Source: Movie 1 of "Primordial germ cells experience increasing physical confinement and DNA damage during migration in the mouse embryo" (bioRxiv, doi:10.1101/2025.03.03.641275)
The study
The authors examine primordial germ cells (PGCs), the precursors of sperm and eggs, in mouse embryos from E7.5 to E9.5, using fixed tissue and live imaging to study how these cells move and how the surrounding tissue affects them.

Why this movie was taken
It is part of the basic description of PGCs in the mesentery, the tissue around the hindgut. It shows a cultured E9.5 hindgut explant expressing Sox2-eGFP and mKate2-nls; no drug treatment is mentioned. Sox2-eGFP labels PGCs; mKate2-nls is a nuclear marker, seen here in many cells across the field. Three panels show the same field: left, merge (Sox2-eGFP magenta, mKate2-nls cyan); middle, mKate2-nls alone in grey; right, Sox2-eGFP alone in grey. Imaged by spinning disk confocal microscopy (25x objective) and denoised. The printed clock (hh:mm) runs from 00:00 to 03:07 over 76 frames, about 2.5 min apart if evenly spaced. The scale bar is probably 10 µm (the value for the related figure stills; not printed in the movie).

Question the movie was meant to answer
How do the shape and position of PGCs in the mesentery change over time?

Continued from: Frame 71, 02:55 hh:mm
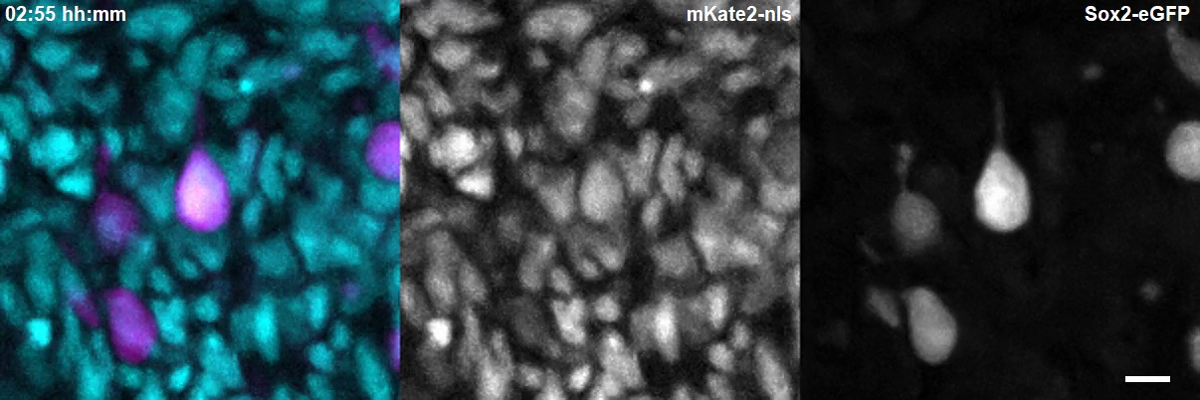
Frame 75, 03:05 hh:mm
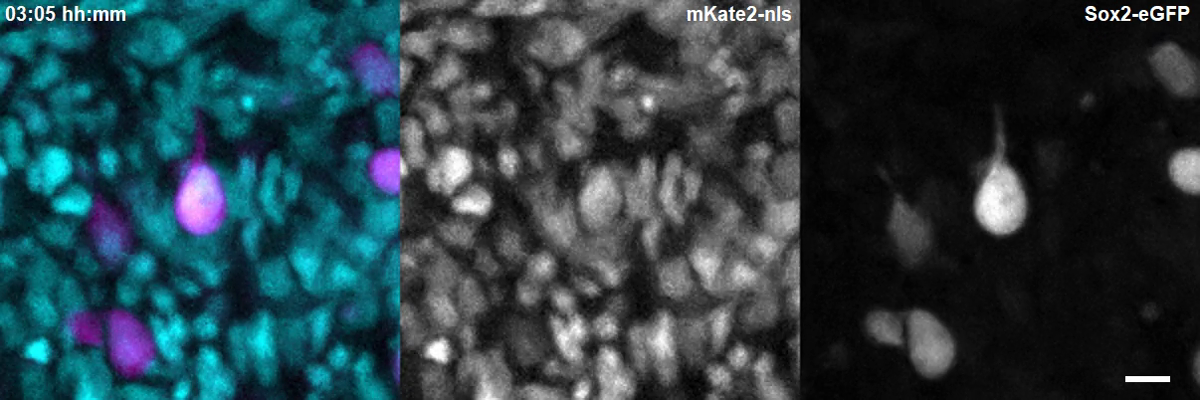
The polarised PGC keeps its single process and rounds up behind it, with the body advancing mainly because it resists the backward tissue drift. Nearby somatic nuclei slide back about 4–5 µm while the rear hardly moves, so it gains roughly 3 µm. The process tip falls back about 3 µm, nearly with the tissue, as the front of the body blunts into a shoulder. This fits a tip anchored in the tissue while rear contraction or traction holds the body forward, though tip retraction could look similar. The nucleus still stays out of the process. A smooth, round PGC farther off simply drifts with the tissue.

The PGC with the knobbed process loses its knob by about 03:00 and goes from round to tapered behind a finer, tilted strand.

The neighbouring PGC's swelling broadens and comes to lie beside the body, and by about 03:02 a thin eGFP bridge at the front corner of the body joins the two across a narrow cleft. The swelling holds almost no mKate2. It is therefore most likely a nucleus-free lobe of this PGC rather than a detached fragment or the nucleated body of another PGC.

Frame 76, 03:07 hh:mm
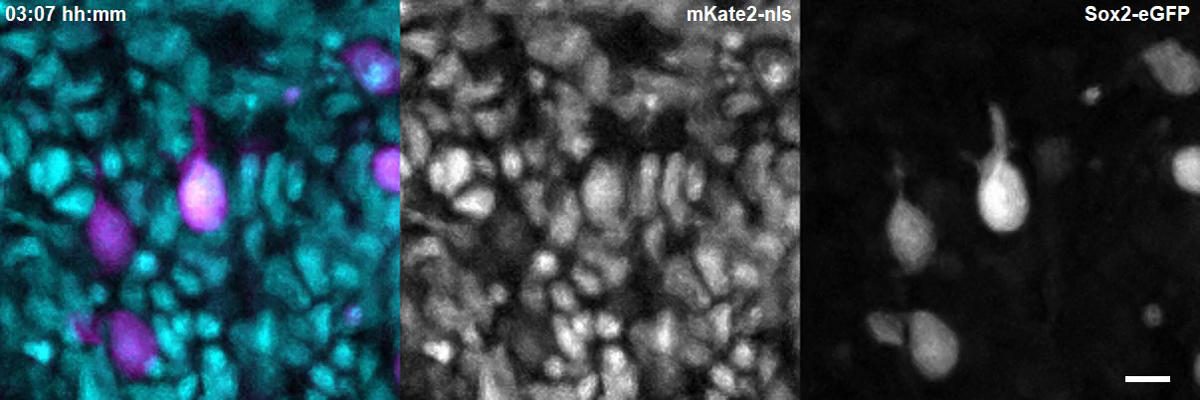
The polarised PGC keeps its process, about 12 µm long, as the movie ends, and starts a new short side spike, about 4 µm long, from the shoulder at its base, where only a faint bulge lay before. It is thus probing sideways again, as it did at earlier pauses. A focal shift complicates this last interval: somatic nuclei change across the field and two small eGFP-positive bodies brighten, perhaps fragments or tips of other cells. The process looks thicker and slightly bent; cytoplasm may be refilling the front, as at 02:00, but a better-focused process would look similar. The body barely moves and the nucleus stays behind the process.

The PGC with the knobbed process brightens, and its strand again ends in a small knob, so the earlier loss of that knob was probably at least partly focal. mKate2 signal at its rear disappears, suggesting that an overlapping somatic nucleus had contributed to it.

The neighbouring PGC's swelling becomes smaller and more angular, still nearly free of mKate2 and still joined to the front corner of the body by the thin bridge across the cleft.

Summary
Primordial germ cells (PGCs) in this explant move intermittently: thin, branching processes explore gaps between somatic cells, one becomes the front, and the bulky body and nucleus follow. The polarised PGC is spindle-shaped at 00:00, rounds by 00:20, then extends, forks and replaces processes with no net gain on somatic nuclei until about 01:10 and only about 4 µm by 01:35. Its front and nucleus elongate at 01:47, and its rear draws up by 01:55. From 02:05 to 02:20 its nucleus lengthens and moves forward, leaving a rear lobe that shrinks by 02:25. It slows behind a probable somatic obstacle at 02:20–02:30, then resumes behind a single process. Its neighbour advances at 00:50–01:10, then creeps.

After 01:10 somatic nuclei slide past the polarised PGC, those ahead and behind by similar amounts, while it stays near mid-field. The view is therefore probably following it, and most of the "backward tissue drift" is its own advance. Its early stillness is real, because the nuclei around it hardly moved either. Actomyosin and adhesion are inferred, not seen.

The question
Shape is clear: PGCs switch within minutes between round, teardrop, spindle and blunt-fronted forms, with processes that branch, retract and regrow (00:00, 01:10, 02:00, 02:25, 03:07). Position is answered relative to surrounding somatic nuclei. If the bar is 10 µm, the polarised PGC gains under 2 µm by 01:10, about 30 µm from 01:35 to 02:20 (roughly 0.65 µm/min), only about 2 µm in the next 10 minutes, and about 9 µm more by 03:07, roughly 45 µm in all and toward its process. That supports a leading role for the process. The neighbour gains about 9 µm by 01:10 and about 14 µm afterwards, so the two centres are roughly 16 µm apart at 01:10, 28 µm at 02:00 and 37 µm at 03:07. For scale, PGCs at the earlier E7.5 stage average about 29 µm/h (PMC3188585), and the polarised PGC's 01:10–02:30 average is similar. Two cells followed in one plane cannot establish population speed, directionality or destination.

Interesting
1. The PGC nucleus may limit passage. It often stays behind thin processes and elongates at 02:05–02:15 before rounding by 02:30. However, the fastest travel includes that elongation, so squeezing need not stop the cell. Confidence is moderate, because somatic nuclei overlap it. A PGC-specific nuclear envelope marker in 3D, with lamin A/C altered in PGCs, would test this.

2. Branch choice may steer PGCs around somatic cells. Forks resolve into one process at 01:35 and again after 02:30, and the front moulds briefly around a somatic nucleus at 00:47–00:50. Confidence is high for remodelling but low for steering. Membrane and F-actin reporters, with local CXCL12 perturbation or laser ablation of one branch, could separate guidance from available space.

3. PGCs may form nucleus-free lobes that could be shed. The neighbour's swelling looks detached at 02:55, but a thin bridge joins it to the body from about 03:02 and it holds almost no mKate2, so shedding is not shown. Small eGFP-positive bodies at 02:00, 02:25 and 03:07 could be fragments, out-of-plane tips or debris. A companion explant movie does show a PGC breaking into small bright bodies. Volumetric membrane imaging with sparse labelling, plus a cell-death reporter, would distinguish these.

